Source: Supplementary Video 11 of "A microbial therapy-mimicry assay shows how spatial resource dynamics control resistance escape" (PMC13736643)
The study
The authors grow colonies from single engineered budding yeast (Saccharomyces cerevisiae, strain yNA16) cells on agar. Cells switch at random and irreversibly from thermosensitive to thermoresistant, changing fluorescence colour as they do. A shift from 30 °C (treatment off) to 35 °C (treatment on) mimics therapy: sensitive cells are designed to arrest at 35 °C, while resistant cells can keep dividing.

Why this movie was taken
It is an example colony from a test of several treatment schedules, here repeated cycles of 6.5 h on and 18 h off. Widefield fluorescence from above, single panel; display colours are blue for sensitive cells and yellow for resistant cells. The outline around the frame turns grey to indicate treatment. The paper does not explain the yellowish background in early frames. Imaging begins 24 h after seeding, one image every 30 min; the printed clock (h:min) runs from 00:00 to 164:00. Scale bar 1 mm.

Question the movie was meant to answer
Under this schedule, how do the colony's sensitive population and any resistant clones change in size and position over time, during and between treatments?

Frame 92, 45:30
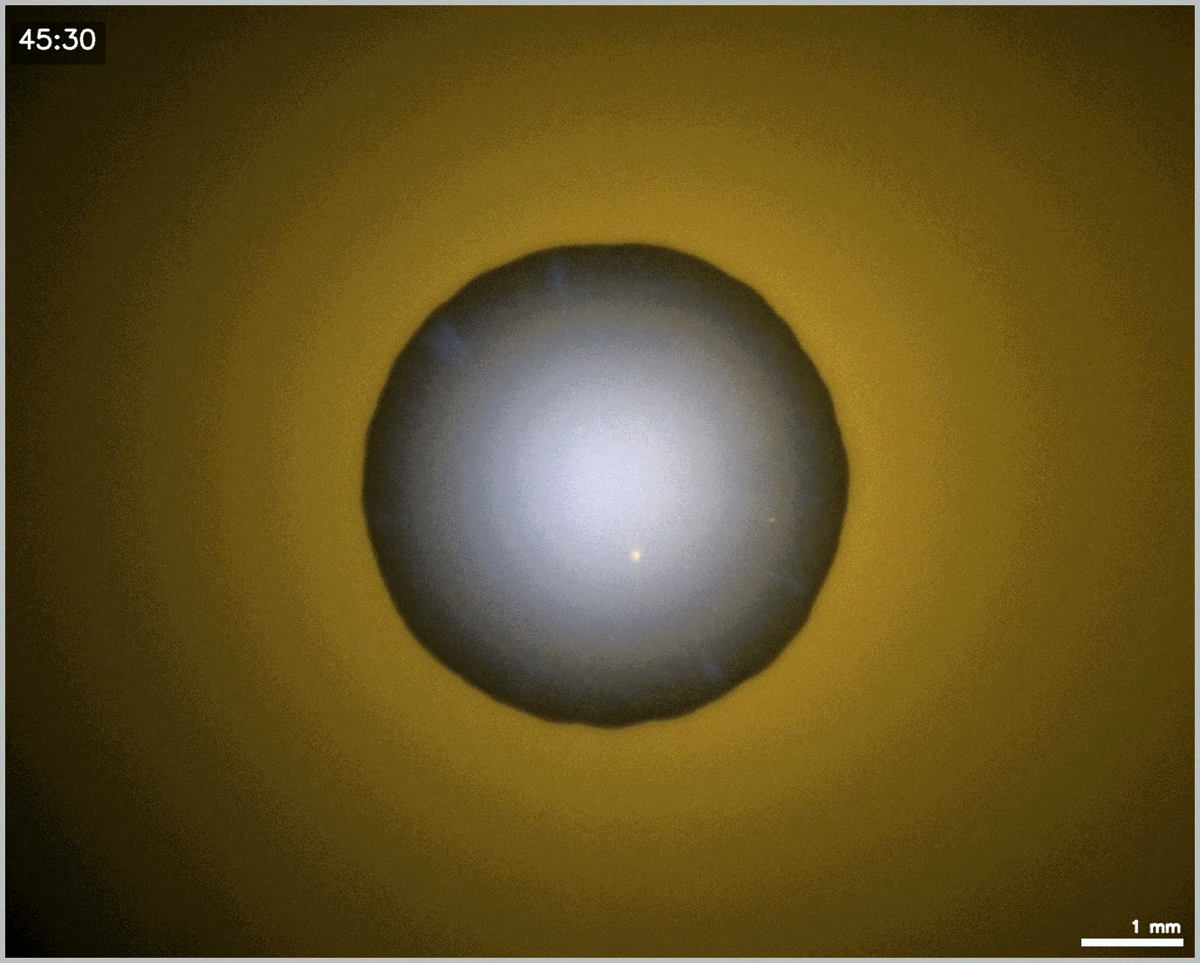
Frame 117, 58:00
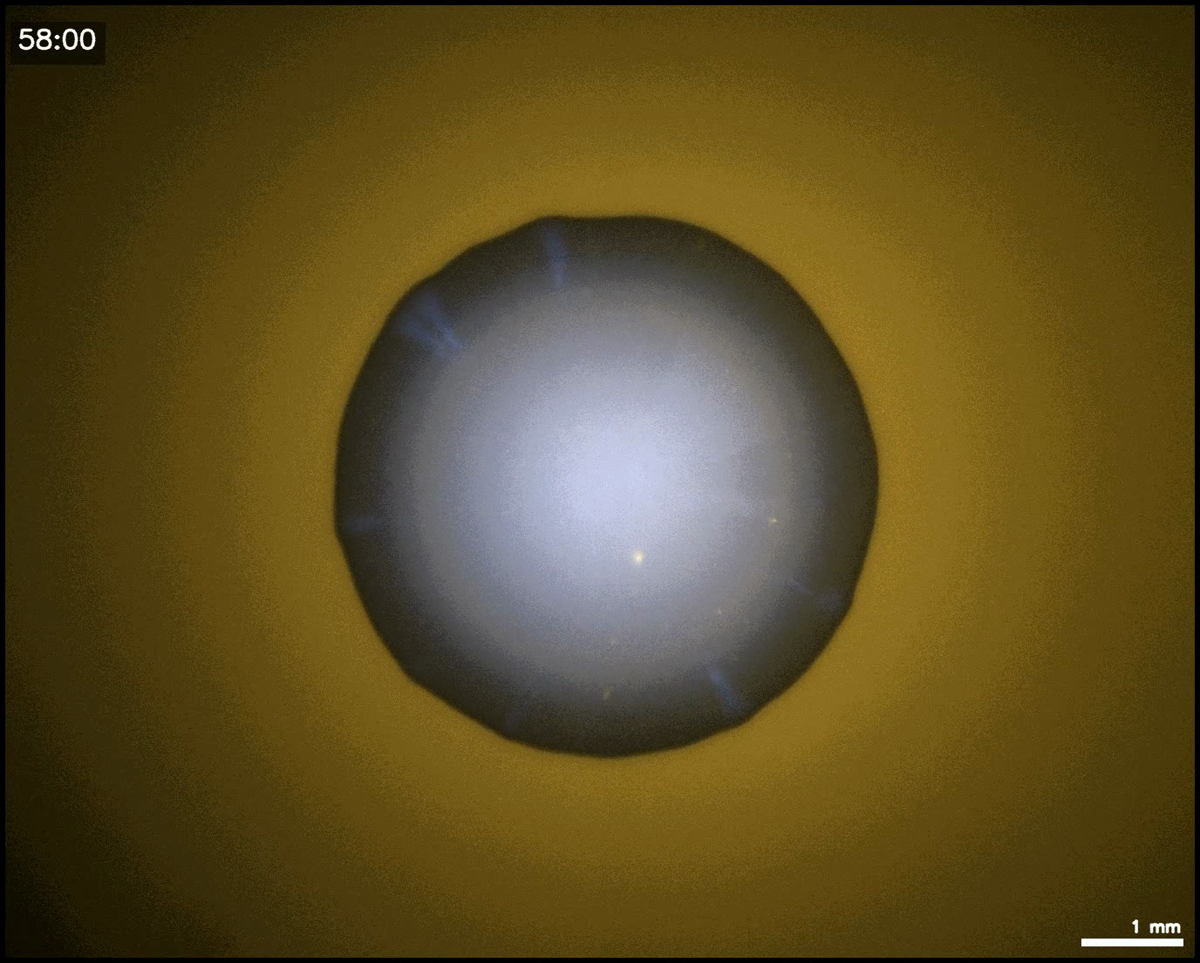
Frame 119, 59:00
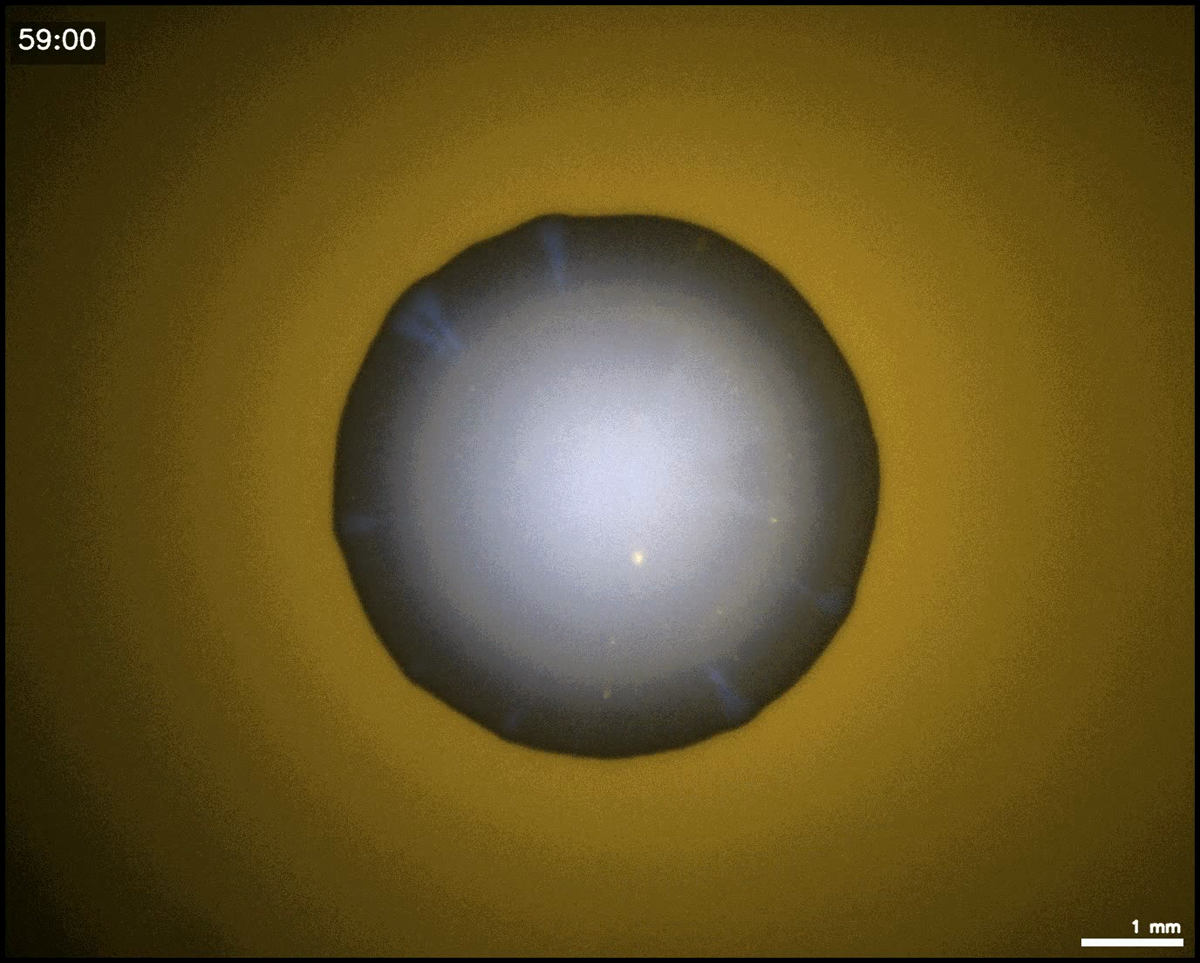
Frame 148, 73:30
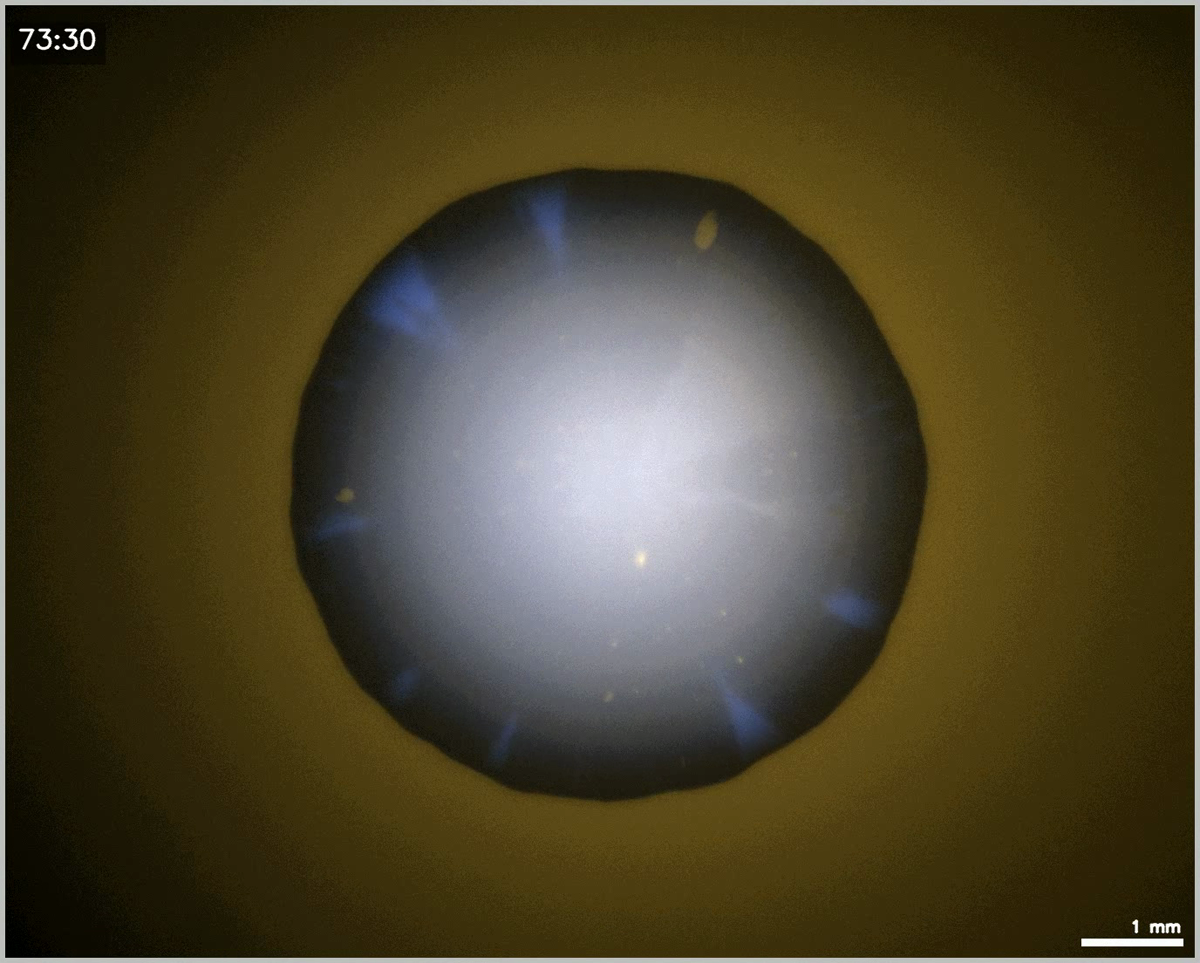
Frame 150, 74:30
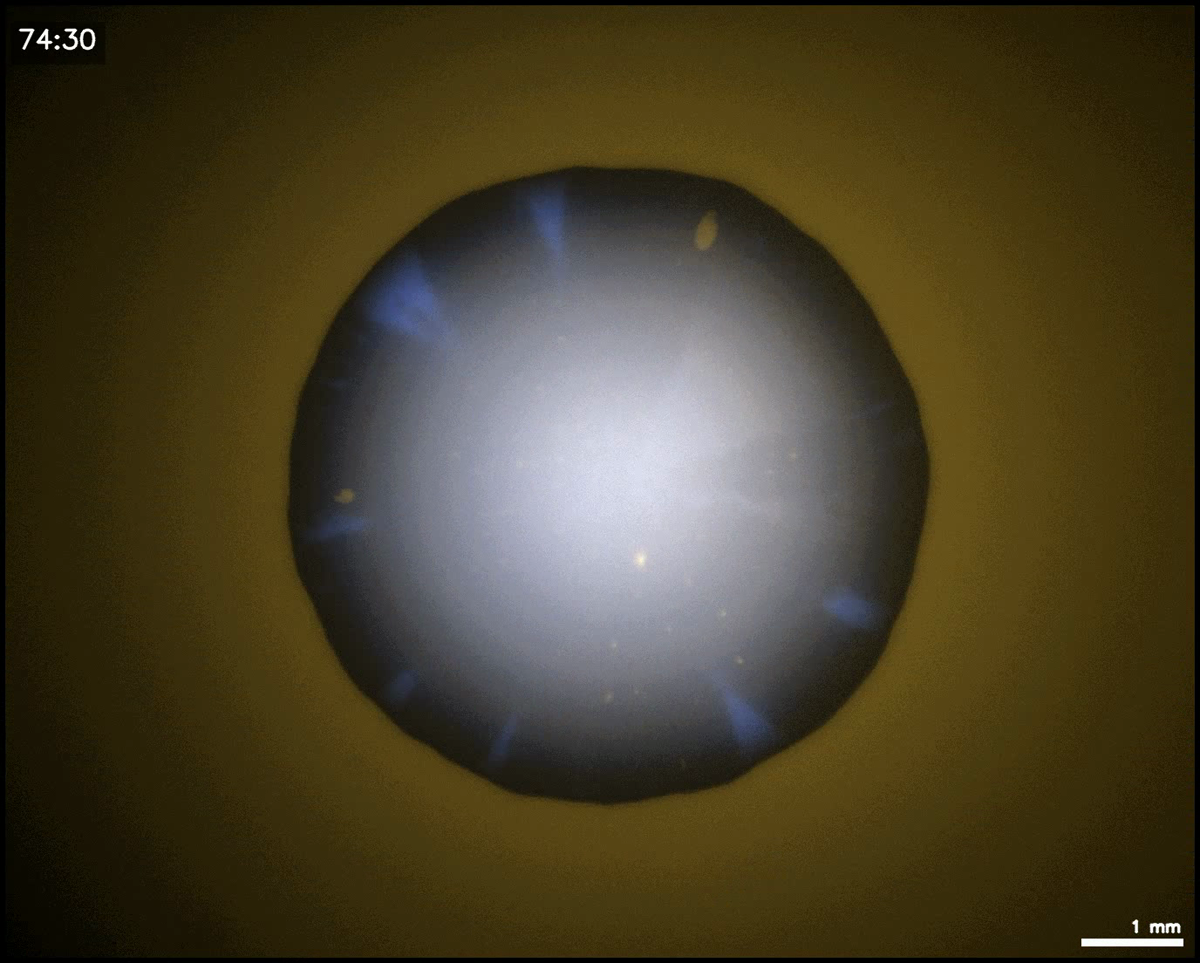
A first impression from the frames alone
Treatment leaves persistent wedges of sensitive cells with stronger reporter signal, later tied to notches in the rim. The frames show patches at flattened rim stretches after the first pulse. They lengthen into radial wedges that persist for over 100 h, and several end at rim indentations by 98:00–147:00. Persistence through repeated regrowth suggests something passed along a lineage. Inferred options are slow-dividing sensitive cells that dilute their reporter less, a heritable change such as altered ploidy or respiratory deficiency, or a locally thicker colony. The background describes only two cell types, so a stable third appearance is unexplained.

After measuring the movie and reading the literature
Bright yeast sectors lead stalls, lag regrowth
In three heat-pulsed yeast colonies, bright wedges of "sensitive" cells at the rim advance slightly faster than their neighbours in the stall after each pulse and slower when growth is fast; why, and whether this is what makes them widen, is untested.

Two tests this reading needs came out against it or cannot be run. If pulses select the bright sectors, they should widen mainly in the stall after a pulse; in the 6.5 h colony only 1 of 12 did, and most widened faster around the pulse itself. Inheritance, cell identity and colony height cannot be tested from these movies.

What is seen is clear. The rim of sensitive yeast is dark, but a few narrow places become bright after the first pulse and lengthen into radial wedges: two peaks by frame 80, thirteen by frame 240, at fixed angles. The first reader was right about persistence and late notches. The start was misread: the rim first sticks out at a wedge, with straighter stretches between.

Wedges and neighbours move differently through the cycle. In windows set by the clock, with wedges found automatically, 26 of 27 advance faster than their flanks 4-11 h after a pulse and slower around the next pulse onset: 12 of 12 at 6.5 h, 10 of 11 at 4 h, 4 of 4 at 9 h. The difference is a few um/h: 16.9 against 13.5 in slow phases, 29.8 against 34.9 in fast ones. Many other angles also show both signs (79 of 538), and only 13 of the 27 exceed the largest null contrast. Actual reversal of edge position in early cycles is clear in about 4 of 7 wedges. This is one colony per schedule.

The untreated colony has thin bright streaks that fade to nothing by 42 h; continuous treatment shows no bright rim to 64.5 h. So growing wedges were seen with pulses, not with these extremes, but longer pulses gave less bright rim, not more.

Slow-growing lineages less modulated by the pulse remain my best explanation, at 55%. Slow growth would also explain brightness through less dilution, but wedges stay bright while they are the faster part, so thickness or another cause may contribute. Untreated streaks are much less slowed than wedges and may not be the same thing. Petites are plausible: colonies showing them were excluded. No marker shows it.

The source shows wedges in Supplementary Fig. 8g without comment; text read and searches found no mention. Slow streaks in yeast fronts are known from the same group. What is left as new is the crossover with treatment phase. Decisive test: pick wedge and neighbour cells; compare growth at 30 C, regrowth after a 6.5 h pulse at 35 C, glycerol growth, DNA content, and colony height.

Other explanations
(1) Passive damping: a slowly cycling cell passes fewer divisions per pulse, with no special tolerance. Same data; not separable from reduced response. About half of the main explanation.
(2) Thickness alone gives brightness. For: widefield blur, faint rise in other channels (17), no height data. Against: wedges still 1.63x neighbours while faster (29). 25% as main cause of brightness; does not give the speed crossover.
(3) Lateral effects: neighbouring lobes or geometry set wedge edge motion (many null angles share signs; wedge flanks move in antiphase). 15%.
(4) Dark lobes are the mutants and wedges the ancestor. For: late dark domes, continued widening of brightness in fast phases. Against: wedges start as narrow foci in a uniformly dark rim (25). 12%.
(5) Polyploid or aneuploid cells after the CDC26/APC arrest: possible, untested. 15% as identity.
(6) Damaged or arrested remnant: they keep advancing. 5%.
(7) Resistance without colour switch: no bright rim to 64.5 h under continuous treatment (42). 4%.
(8) Edge-tracing bias: a constant bias cannot change with phase; corners visible by eye (25, 27). 3%.

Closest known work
PMC9789051 (opened, passages only; same group): slower-growing yeast clones form narrow, persistent streaks before being expelled from the front. Same: slow streaks in a yeast front. Left as new: sectors in unswitched cells under repeated pulses, with front speed crossing that of neighbours each cycle.
PMC11767389 (opened, passages only): rho-minus yeast selected by fluconazole; differs in stress, no space or cycles, and identity is tested there.
Openings only: PMC10653939 (echinocandin-tolerant petites, 33), PMC3927587 and PMC9678356 (slow growth v stress resistance in yeast, 32). The slow-growth/stress-survival link is known.

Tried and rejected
Failed prediction: widening mainly in the lag (42). Withdrawn: the earlier statement that pulses let wedges widen, and that all wedges dent and bulge each cycle (24). First test used hand-picked wedges (7, 7, 2) and phases chosen from neighbour speed, which can favour the result; repeated with detected peaks and clock windows (41). The untreated row in a check is vacuous because both windows are identical. First width script returned no values (41); fixed (42). First edge tracer failed on late domes (18), replaced (21). Rejected: flattened rim at birth (25); treatment needed to create any bright streak (7). Not done: channel unmixing, colony height, 11.5 h/21 h crossover, replicate colonies. Authors adjusted display tables (22), so absolute brightness over time is not reliable.

